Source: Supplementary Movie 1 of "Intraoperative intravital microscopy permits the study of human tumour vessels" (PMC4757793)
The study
The authors built a portable epifluorescence microscope for the operating room and tried it on the tumours of melanoma patients during surgery, to examine the blood vessels in living human tissue.

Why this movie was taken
It is the representative recording from one patient (Patient #1). In the trial, tumours were generally exposed through a skin incision with the vessels kept intact, or viewed through thinned skin; which applies here is not stated. Fluorescein, a small green-fluorescent dye, was injected through a peripheral vein (0.5 ml of 25% per observation). The single greyscale panel shows fluorescein-channel signal; there is no cell-specific marker. Melanoma can be darkly pigmented, and fields may include surrounding fat tissue; nothing is labelled in the frames. Magnification × 100; acquisition about 20 frames per second (minimum exposure 0.05 s). Breathing was held for up to 30 s to reduce motion. Image settings could be adjusted during recording, so grey levels may not be comparable throughout. No clock or scale bar is visible in the supplied frames; many frames are duplicates, so playback timing is uncertain.

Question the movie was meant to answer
Can vessels be seen in a living human tumour with this microscope, and how does the dye signal in vessels and surrounding tissue behave over the recording?

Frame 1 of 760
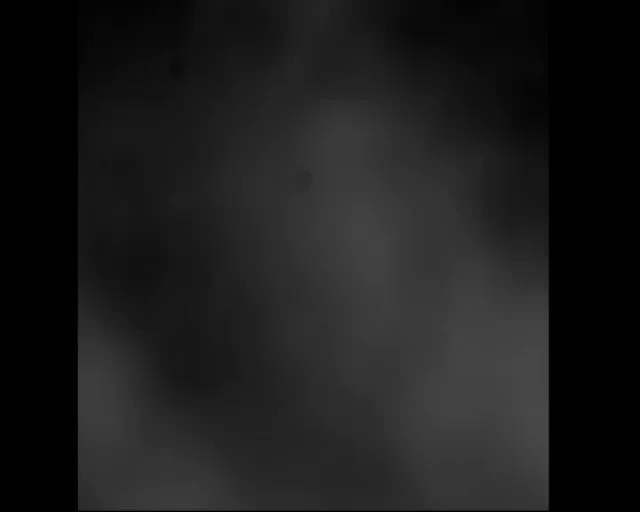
The tissue is a living human melanoma, still fed by the patient's circulation. Arterioles deliver blood to capillaries, where oxygen and small solutes cross the endothelium, and venules drain it. In other tumours these vessels are often tortuous, unevenly perfused and leaky, which hampers drug delivery. Fluorescein injected into a peripheral vein passes through the heart and lungs before reaching the tumour, typically within tens of seconds. Much of it binds plasma albumin, while the small free fraction crosses most capillary walls outside the brain and retina. Signal confined to lumens would therefore report perfusion, and signal building up between vessels would report leakage into the interstitium. Red cells carry no dye and can pass as dark shadows in bright plasma.

At this moment the tissue shows no vessel that stands out from its surroundings: it gives only a weak, diffuse glow, crossed by a broad, blurred dark zone, with no lumen edges or moving cells to identify. The dye bolus may not have arrived, leaving autofluorescence from collagen or fat, or residual dye; but defocus could equally hide filled vessels. The dark zone is probably tissue that absorbs light, such as pigmented tumour or blood, or simply lies deeper. A single frame cannot separate these.

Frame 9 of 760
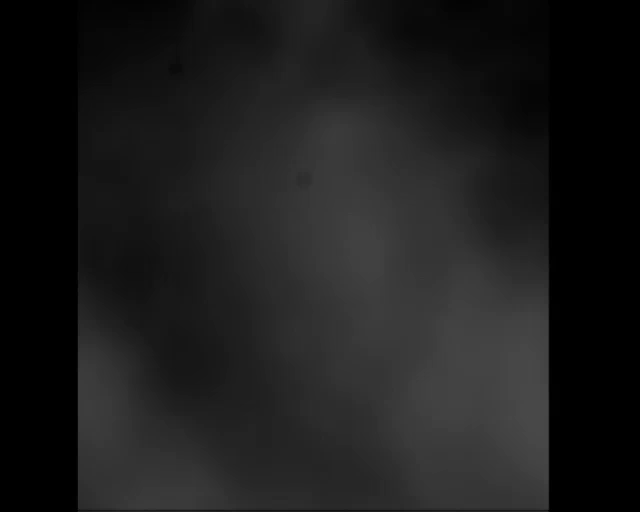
The tumour has not visibly taken up a dye bolus over this short interval. The glow neither brightens nor sharpens into vessel lumens, so there is still no sign of plasma flow or of fluorescein spreading between vessels. Eight frames would cover less than half a second at the acquisition rate, if playback matches it, which is brief compared with the usual travel time from a peripheral vein.

The small change is that the edge of the broad dark zone creeps over the neighbouring brighter tissue, by an amount that suggests slight tissue motion, probably from the pulse, residual breathing or contact with the microscope, rather than local darkening. Two small round dark spots stay in place, so they are more likely specks in the optics than red cells or pigmented cells. What makes the zone dark remains open.

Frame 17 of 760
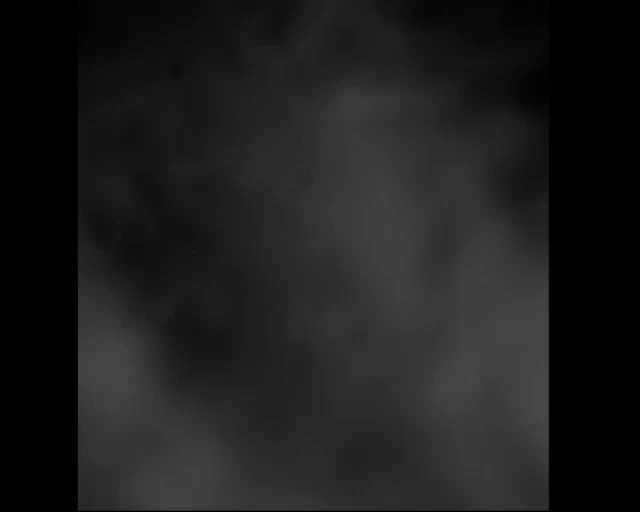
The tumour is moving as one piece beneath the microscope, and slightly finer tissue structure is emerging from the blur. The pale ridge, the dark patches and the brighter tissue at the margin shift in broadly the same direction, so more of that marginal tissue enters view without fluorescein having to reach it. The two round spots hold their place while the tissue slides past, which strengthens the case that they sit in the optics.

The broad glow now breaks into small mottled patches, with a faint streak near one margin. Because these details appear in several places without a clear overall rise in signal, the tissue is probably coming closer to focus rather than filling with dye. The streak could be a collagen strand, a gap between fat lobules or a vessel, but it has no paired walls or moving cell shadows. Perfusion and leakage therefore remain undetermined.

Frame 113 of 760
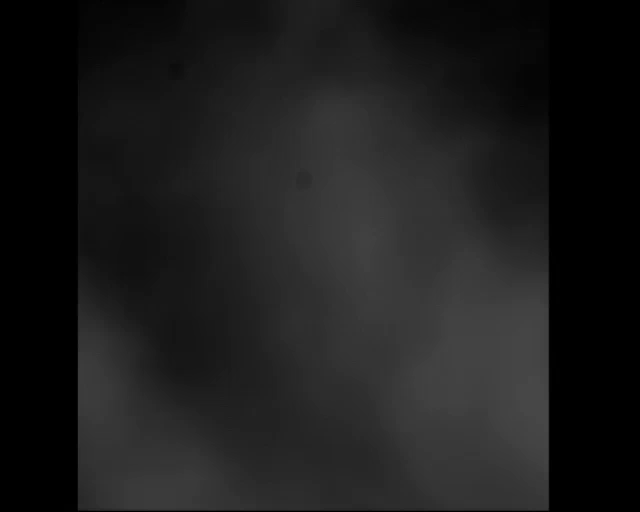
The tissue briefly shows its architecture, and part of it looks like fat. Clusters of rounded, dark bodies with thin bright rims appear, then blur away again; they are probably adipocytes, whose lipid droplets would exclude a water-soluble dye, leaving signal in the matrix and perhaps capillaries around them. Part of the broad dark zone resolves into these bodies, so pigmented tumour or pooled blood now seems a less likely explanation there.

A narrow, curving dark band also emerges along the opposite side and seems to continue into a pale strand. It is the first plausible vessel: haemoglobin absorbs the blue excitation light, so blood without dye would look dark. A fold or pigmented strand remains possible, and no cell movement confirms flow. The band stays dark while in view and the rims do not steadily brighten, which fits a bolus that has not arrived. Detail comes and goes across the whole field, reflecting changing focus rather than filling and clearing.

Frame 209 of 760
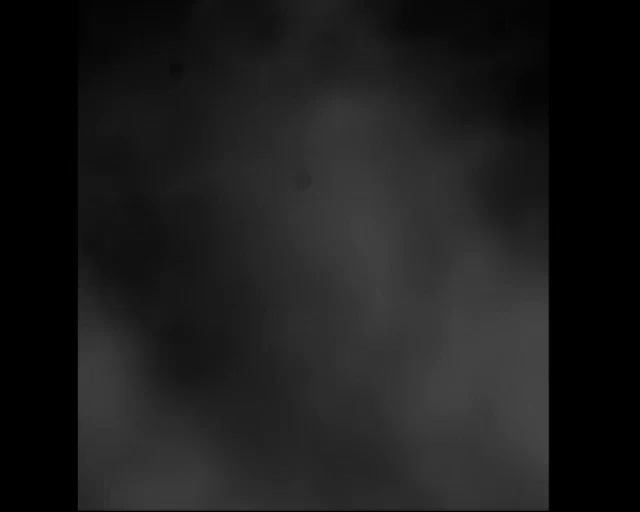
The tissue swings into focus and out again, returning to almost the same place, so the change is mechanical and not a vascular response. The same rimmed bodies and dark band sharpen, hold nearly still for a while, then dissolve together. Two similar excursions in a row suggest a rhythmic push, probably breathing: about 96 frames per cycle would be near 5 s at the acquisition rate, plausible for a ventilated patient, though playback timing is uncertain and hand movement could contribute.

While the view is sharp, blood is probably already moving here. A faint, mottled strand crosses the fat between the adipocytes and the dark band, and its small bright and dark patches slide along it in one direction, away from the rimmed bodies, while the tissue around it stays put. That fits a perfused microvessel with clusters of red cells separated by plasma gaps or white cells, seen without a dye bolus.

The closely packed bodies with thin curved rims strengthen the adipocyte reading. The dark band looks like two limbs heading toward the same margin, the longer one narrowing as it curves beside the fat. It could be a branching vessel holding undyed blood or a fold; unlike the strand, it shows no moving contents. No dye arrival or leakage is evident yet.

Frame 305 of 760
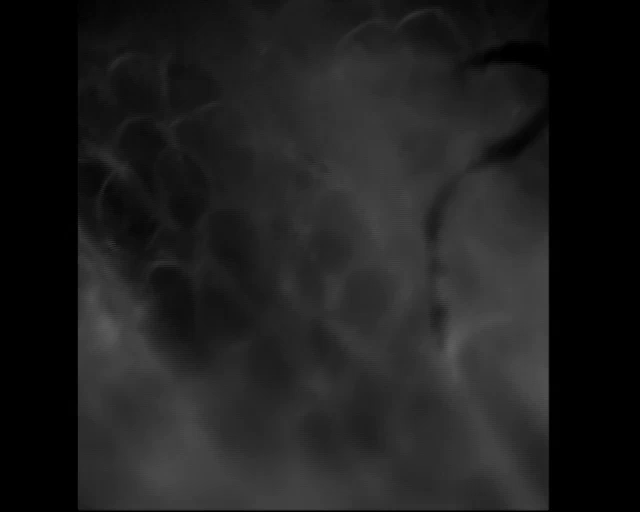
The tissue settles into focus and, after one brief softening, holds almost still, so moving blood can be told from tissue motion. A third blur at the earlier spacing does not arrive, which weakens the 5 s rhythm I proposed; a breath-hold or steadier contact could explain the calm.

The faint strand crossing the fat carries flow. Bright beads and dark gaps travel along it repeatedly toward the side of the dark band; one round bead covers about an adipocyte's width in 16 frames, under a second at the acquisition rate if playback matches it. The beads are probably plasma gaps or white cells between clusters of undyed red cells. The strand itself hardly brightens, so this is perfusion without evident new dye.

Adipocytes now seem the best reading of the packed, rounded bodies, whose thin rims meet at shared borders; paler, softer ones probably lie deeper. Human adipocytes are typically 50–100 µm across, and the dark band is roughly a quarter to half as wide as a body, which would suit a small arteriole or venule. Yet its uneven stretches keep their places while the strand's contents move, so it is a stagnant vessel or not a vessel at all.

The band stays dark and the rims show no sustained brightening, so neither dye filling nor leakage is evident.

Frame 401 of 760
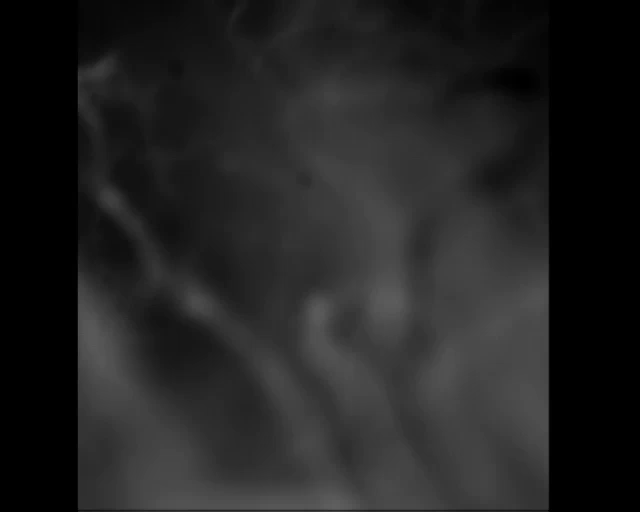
Fluorescein has probably reached this tissue, and it enters different microvessels at different times. While the adipocytes and dark band stay fairly sharp and nearly still, the tortuous strand beside one adipocyte brightens from about frames 341 to 357, together with short arms bending around that cell. A broad, soft vessel at the tissue margin brightens over almost the same frames. The longer strand crossing the fat follows, its end nearest the marginal vessel ahead of its far end, which stands out only around frames 385–389, roughly 2 s after the first vessel at the acquisition rate if playback matches it. This staggered brightening fits dyed plasma entering from the marginal side, although a depth shift near the end may exaggerate the delay. The arms would suit capillaries wrapping an adipocyte.

The strand that carried moving beads before the bolus shows no comparable brightening. Its beads still travel the same way, slowing at times, so blood is flowing there but dyed plasma has not arrived.

The dark band also stays dark as its neighbours fill. It could be a later-filling venule, a stagnant vessel or a non-vascular fold, so my vessel reading is less secure.

Finally the tissue shifts and blurs. The strands look wider then, but this is defocus, not evidence of dilation or leakage.

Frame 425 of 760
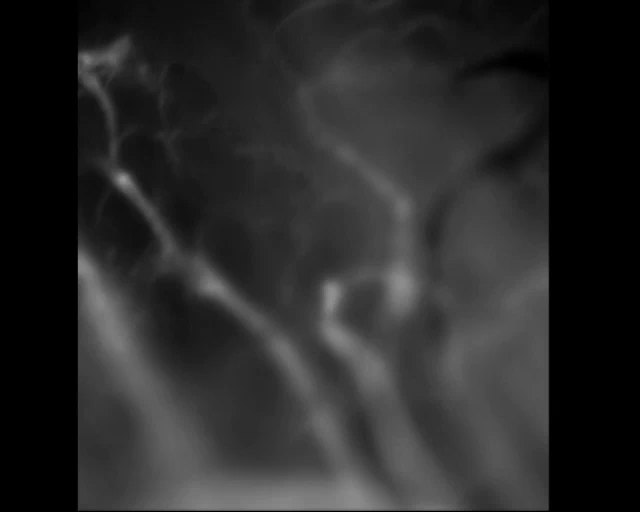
The tumour's surrounding tissue now shows a perfused microvascular network, which strengthens the case for dye arrival. After a deeper blur, the vessels return at nearly the same places but brighter and more extensive than before. Refocusing explains their crisp edges, but broad, still-soft structures, including a probable larger vessel at the margin, brighten too. That fits fluorescein rising in plasma, though a changed image setting could contribute.

The long vessel crossing the fat gives off fine side branches, probably capillaries around adipocytes. Beside it, a tortuous vessel bends sharply, and a thin arch seems to join it to its neighbour. Such a course is common in tumours but also occurs in normal fat. Bright spots at bends and junctions keep their places, so they are probably segments running toward the viewer or overlapping, not travelling dye.

The adipocyte spaces stay dark, so no leakage is evident there. The old dark band also remains unfilled, making a fold or late-filling vessel still possible.

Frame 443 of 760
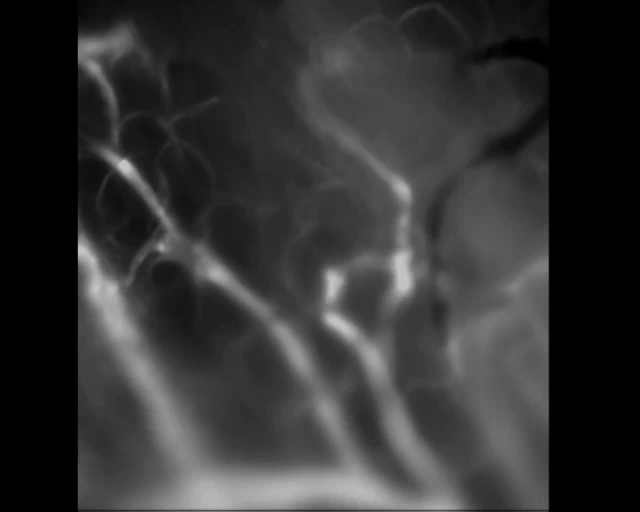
The network around the fat stays perfused, and its connections become easier to trace. The tortuous vessel and its neighbour now appear joined twice, by the thin arch and by a fainter limb below, which suggests a small anastomotic loop; overlap at different depths could imitate one. Such a loop would give blood alternative routes, but flow through it cannot be read. Fine arcs wrap rounded dark cells in several places, strengthening the view that capillaries supply individual adipocytes. The long and tortuous vessels broaden toward the larger marginal vessel, as branches of a feeding arteriole or tributaries of a draining venule would.

Fluorescein is probably still rising in the plasma. Refocusing sharpens much of the new detail early on, but the long and tortuous vessels, the soft marginal vessel and the broad trunk at the edge of the fat all keep gaining signal through the interval, while the nearest adipocyte spaces hardly change. Refocusing alone would redistribute light rather than add it. Vessel edges tighten without a spreading halo, giving no evidence of leakage. The old dark band stays unfilled beside bright vessels, making a fold or gap more likely, though late filling remains possible.

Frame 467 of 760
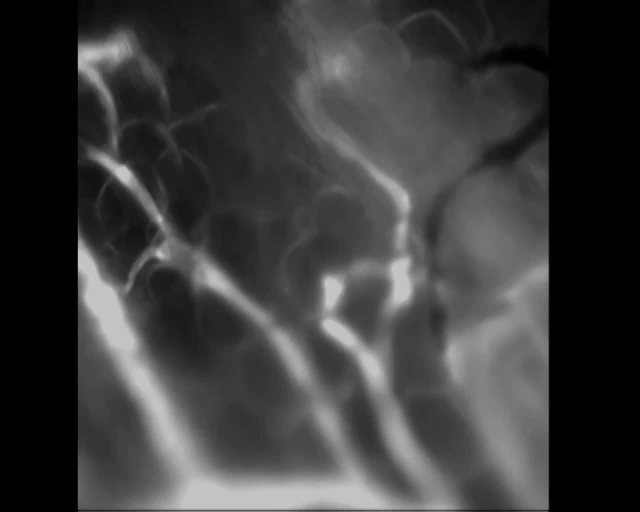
Fluorescein is probably still accumulating in the plasma of the larger vessels. The broad vessel at the fat's edge brightens step by step until its core loses detail, and the marginal vessel it joins brightens with it. The long vessel crossing the fat changes much less, so a uniform change in image setting cannot easily explain the pattern, although focus may contribute.

The finer vessels became visible first and the wide trunk is gaining signal later. Dyed blood reaching a collecting venule from its tributaries would give that order, so I now lean toward drainage. It remains a guess, because the trunk was out of focus earlier and flow direction is still unseen. The trunk's apparent widening is more likely glare from near-saturated signal than dilation.

A fine side branch ends close to the trunk and may connect with it or pass at another depth. The adipocyte spaces stay dark with no halo advancing into them, so no clear leakage has appeared, and the old dark band remains unfilled.

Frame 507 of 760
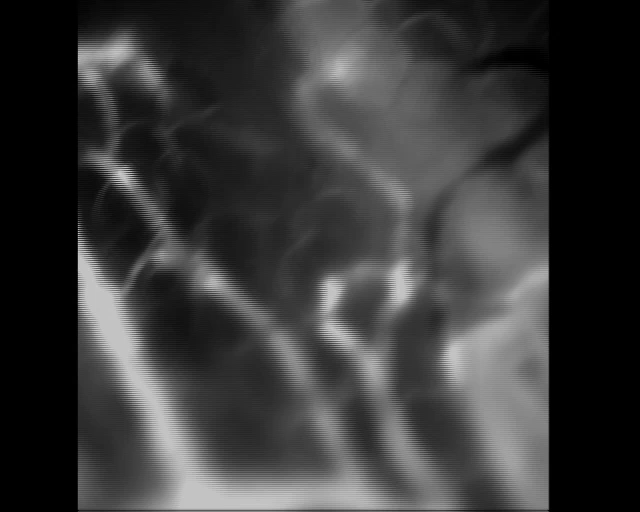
Fluorescein is probably still reaching the broad structure beyond the old dark band. That area brightens progressively until about frame 495 while the long vessel crossing the fat changes little, so the gain is not simply a uniform brightness adjustment. The picture then goes completely black around frame 499 and returns dimmer everywhere, which is an interruption or a changed setting and not a loss of blood or dye.

A compact spot at the structure's corner becomes nearly saturated without travelling, like the bright bends of the tortuous vessel, and is probably a dyed segment running in depth. The wider area could be a large vessel out of focus, filling late as a collecting venule might, or connective tissue receiving leaked dye. It has one fairly clear edge but no two walls to settle this, making it the first place where leakage is a serious possibility.

The trunk bordering the fat also stays bright along more of its length. The adipocyte spaces remain much darker, but a weak haze rises over several of them before the blackout; glare from the brightening trunk and deeper tissue explains this as easily as leakage. The old dark band still takes up no dye, making a fold or gap more likely. Fine capillaries fade at the end as the tissue blurs, so this does not show emptying.

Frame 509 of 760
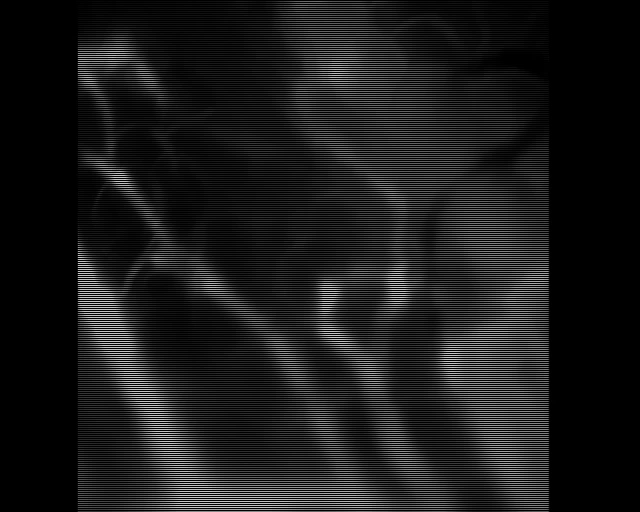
The vessels have not emptied. The same perfused network is still there, and the sudden darkening is best explained by the video, because black lines now interrupt the image and the fat, vessels and broad glowing areas all dim together within about one frame. Blood would need longer to clear fluorescein, and wide and narrow vessels, which carry blood at different speeds, would not lose it at the same moment.

The relative pattern is largely kept: the trunk bordering the fat and the bends of the tortuous vessel remain among the brightest parts, the adipocyte spaces stay dark, and the old dark band is still unfilled. Small shifts of the trunk and its fine side branch probably reflect tissue motion or a slight focus change. That branch now curves more clearly around the top of a rounded dark body, as a capillary around an adipocyte would, though its junction with the trunk is still uncertain.

Faint capillary arcs are harder to see, which does not show lost perfusion. Whether the broad area beyond the dark band holds leaked dye remains open.

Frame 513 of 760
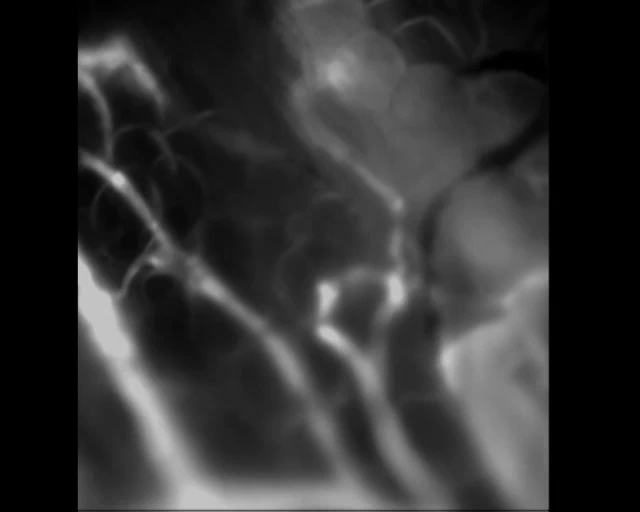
The perfused network reappears intact after the picture goes fully black around frame 511, confirming that the vessels had not emptied. Four frames are too few for a refill, and the whole field returns together. It returns somewhat dimmer than before the interruption, with the dark adipocyte spaces lowered too, so a changed exposure, gain or display level is likely and the brightness says nothing about dye arrival or washout.

With sharper focus, the fine side branch now runs around the rounded dark body up to the edge of the trunk, so a true junction is more likely, though overlap remains possible. The tortuous vessel also continues through a narrow, uneven segment into a strand bordering the glowing tissue, making it one longer route.

That glowing tissue resolves into bulging, overlapping bodies about as large as the dark adipocytes. They are probably fat cells with dye or autofluorescence above, below or between them; leakage there is unproven. The unfilled dark band follows their curved borders and forks between them, so I now favour a cleft between fat lobules over the vessel I first proposed.

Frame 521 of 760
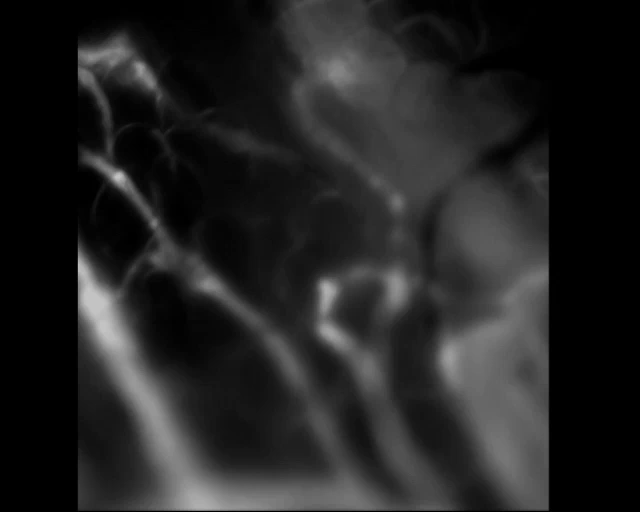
The vessels are still filled, and this dimming is unlikely to be fluorescein washing out. Another fully black moment, around frame 515, is followed by a stepwise fall in which the trunk, the capillary-sized branches, the glowing fat lobule and the dark adipocyte spaces all lose signal together. The darkest spaces lose proportionally most, although they held little dye, whereas clearance should depend on each vessel's flow. A lowered exposure, gain or display level fits better, so no change in dye concentration can be read.

Against that dimming, one vessel gains. The strand that carried moving beads across the fat before the bolus becomes brighter and more continuous, beginning near the bent vessel at the upper end of the fat. The bent vessel also gains internal detail, so a small depth shift contributes, but dyed plasma may be starting to enter this slow route.

Meanwhile the tortuous vessel softens and its narrow link toward the lobule almost disappears, which does not show closure. The trunk's saturated core shrinks to a short stretch, but its outline stays broad and soft, so neither constriction nor leakage is evident.

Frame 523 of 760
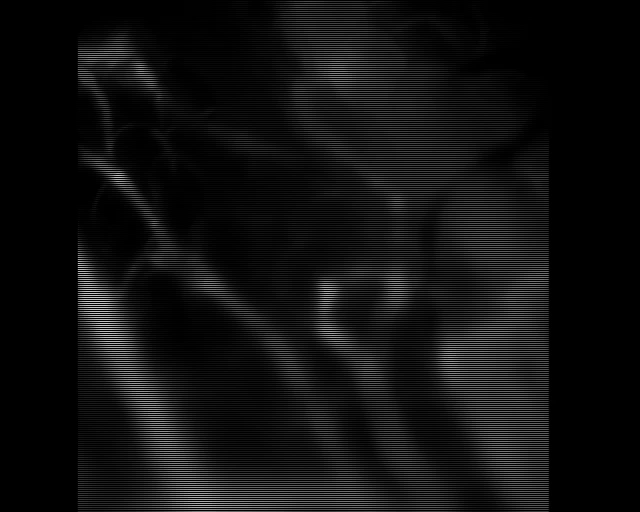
The vessels show no sign of losing blood or dye. The black lines seen at frame 509 are back, and the trunk, fine branches, glowing fat lobules and adipocyte spaces all darken together within two frames, about 0.1 s at the acquisition rate if playback matches it. That is too fast and too uniform for fluorescein clearance, and the earlier episode reversed within four frames, so this is again a video effect.

The network keeps its layout beneath the lines. The long vessel still crosses the fat, the side branch still curves around its rounded dark body toward the trunk, and the tortuous vessel keeps its bends. Fine texture in the bent vessel and along the strand bordering the lobule is lost, which does not show closure.

No bright halo spreads from the trunk into the adipocyte spaces, but with the signal this suppressed, slight leakage could be missed. Flow direction also remains unknown.

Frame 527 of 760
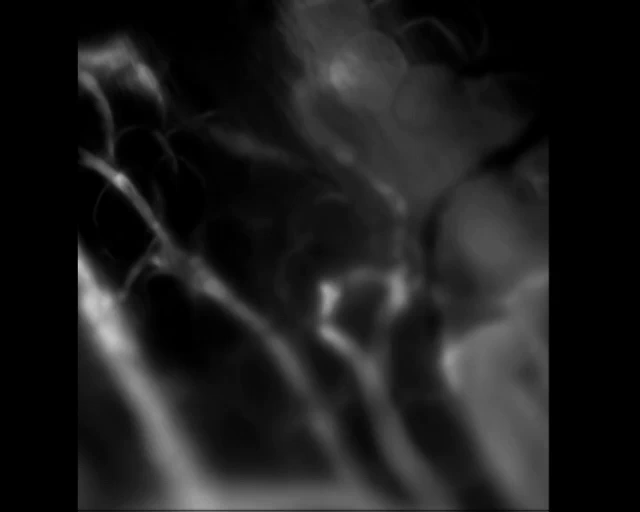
The network is still perfused: once the dark lines clear, the trunk, long vessel and capillary arcs return together in their former places, so the dimming was not washout. The tissue is also better focused, so newly visible vessels cannot be counted as newly filled.

The trunk is no longer saturated along its upper part, and its lumen looks uneven, with two brighter patches close to where the side branch meets it. In a venule, plasma streams from joining tributaries can run side by side before mixing, which would look like this; overlapping vessels or differences in depth could too, and no movement shows flow. The side branch now traces from a small bright bead at the long vessel to the trunk's edge, making a cross-connection between them more likely.

Fine arcs again outline rounded adipocytes, and the narrow link from the tortuous vessel to the lobule's border reappears, confirming that it had not closed. The spaces beside sharp vessel edges stay dark, so leakage remains unproven.

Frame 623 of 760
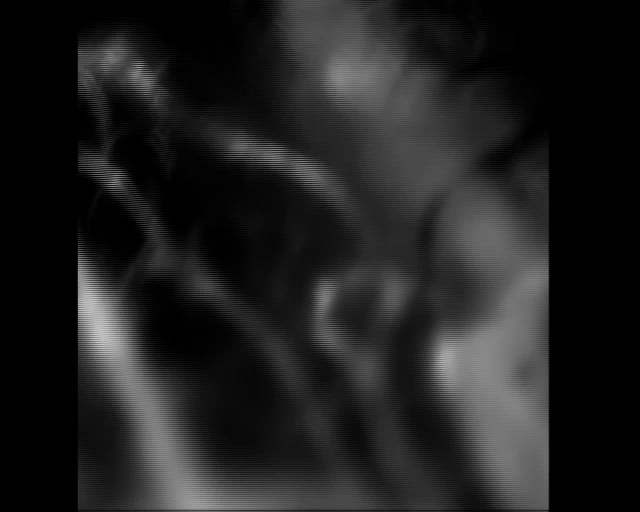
Fluorescein is now travelling down the slow vessel that crosses the fat from the bent upper vessel. After a black moment around frame 529 and one more step down in brightness, the picture settles and the vessel lights up in sequence, its part nearest the bent vessel first. The bright front advances by nearly two adipocyte widths over about 45 frames (2 s if playback matches acquisition), heading for the tortuous vessel's loop. Beads moved along this path in the same direction before the bolus, so this is slow flow delivering dye late, with focus playing a smaller part.

The beaded strand bordering the glowing lobule fades early, while nearby fat-cell outlines persist. It breaks up beside the loop first and the gap extends away from it, as dyed plasma replaced by undyed blood would do, although a shift in depth remains possible.

The glowing lobules brighten by about half under this steadier picture, while the long vessel shows no comparable gain. Dye is therefore probably still accumulating there, in deeper late-filling vessels or as leakage; these views cannot separate the two. The dark cleft remains unfilled and the neighbouring adipocyte spaces stay dark. The final loss of capillary detail coincides with tissue-wide blur and returning lines, and does not show emptying.

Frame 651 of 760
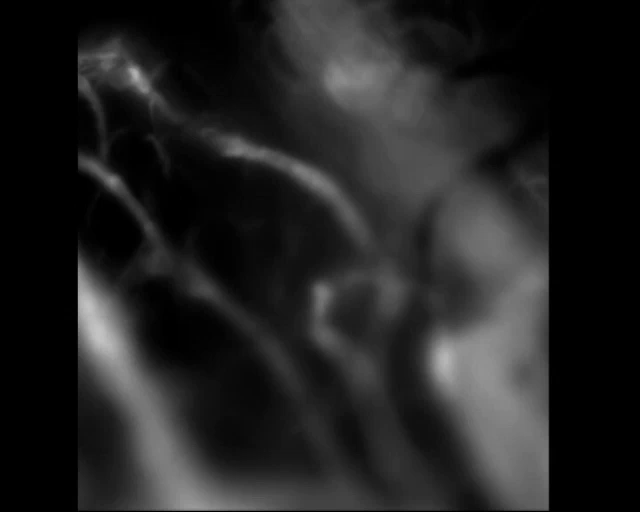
The network stays perfused, and the dye front in the slow vessel nears the tortuous vessel's loop. The bright column keeps extending once the dark lines clear, until only a short, faint gap separates it from the loop's nearer limb. It advances at about the pace seen before frame 623, again from the bent vessel's side toward the loop, so continued flow is the best explanation. A connection there would let this blood join the loop, but overlap remains possible.

Depth also changes: the bent vessel resolves into several fine, crossing strands just as the side branch beside the trunk and the fat-cell outlines soften. Local tilt may help reveal the slow vessel, but it would not by itself produce a bright end that moves steadily in the direction the earlier beads travelled.

The side branch was crisp up to the trunk shortly before it blurred, so it has not closed. The trunk's softer, wider outline is not dilation. The neighbouring adipocyte spaces stay dark, so no leakage is evident there.

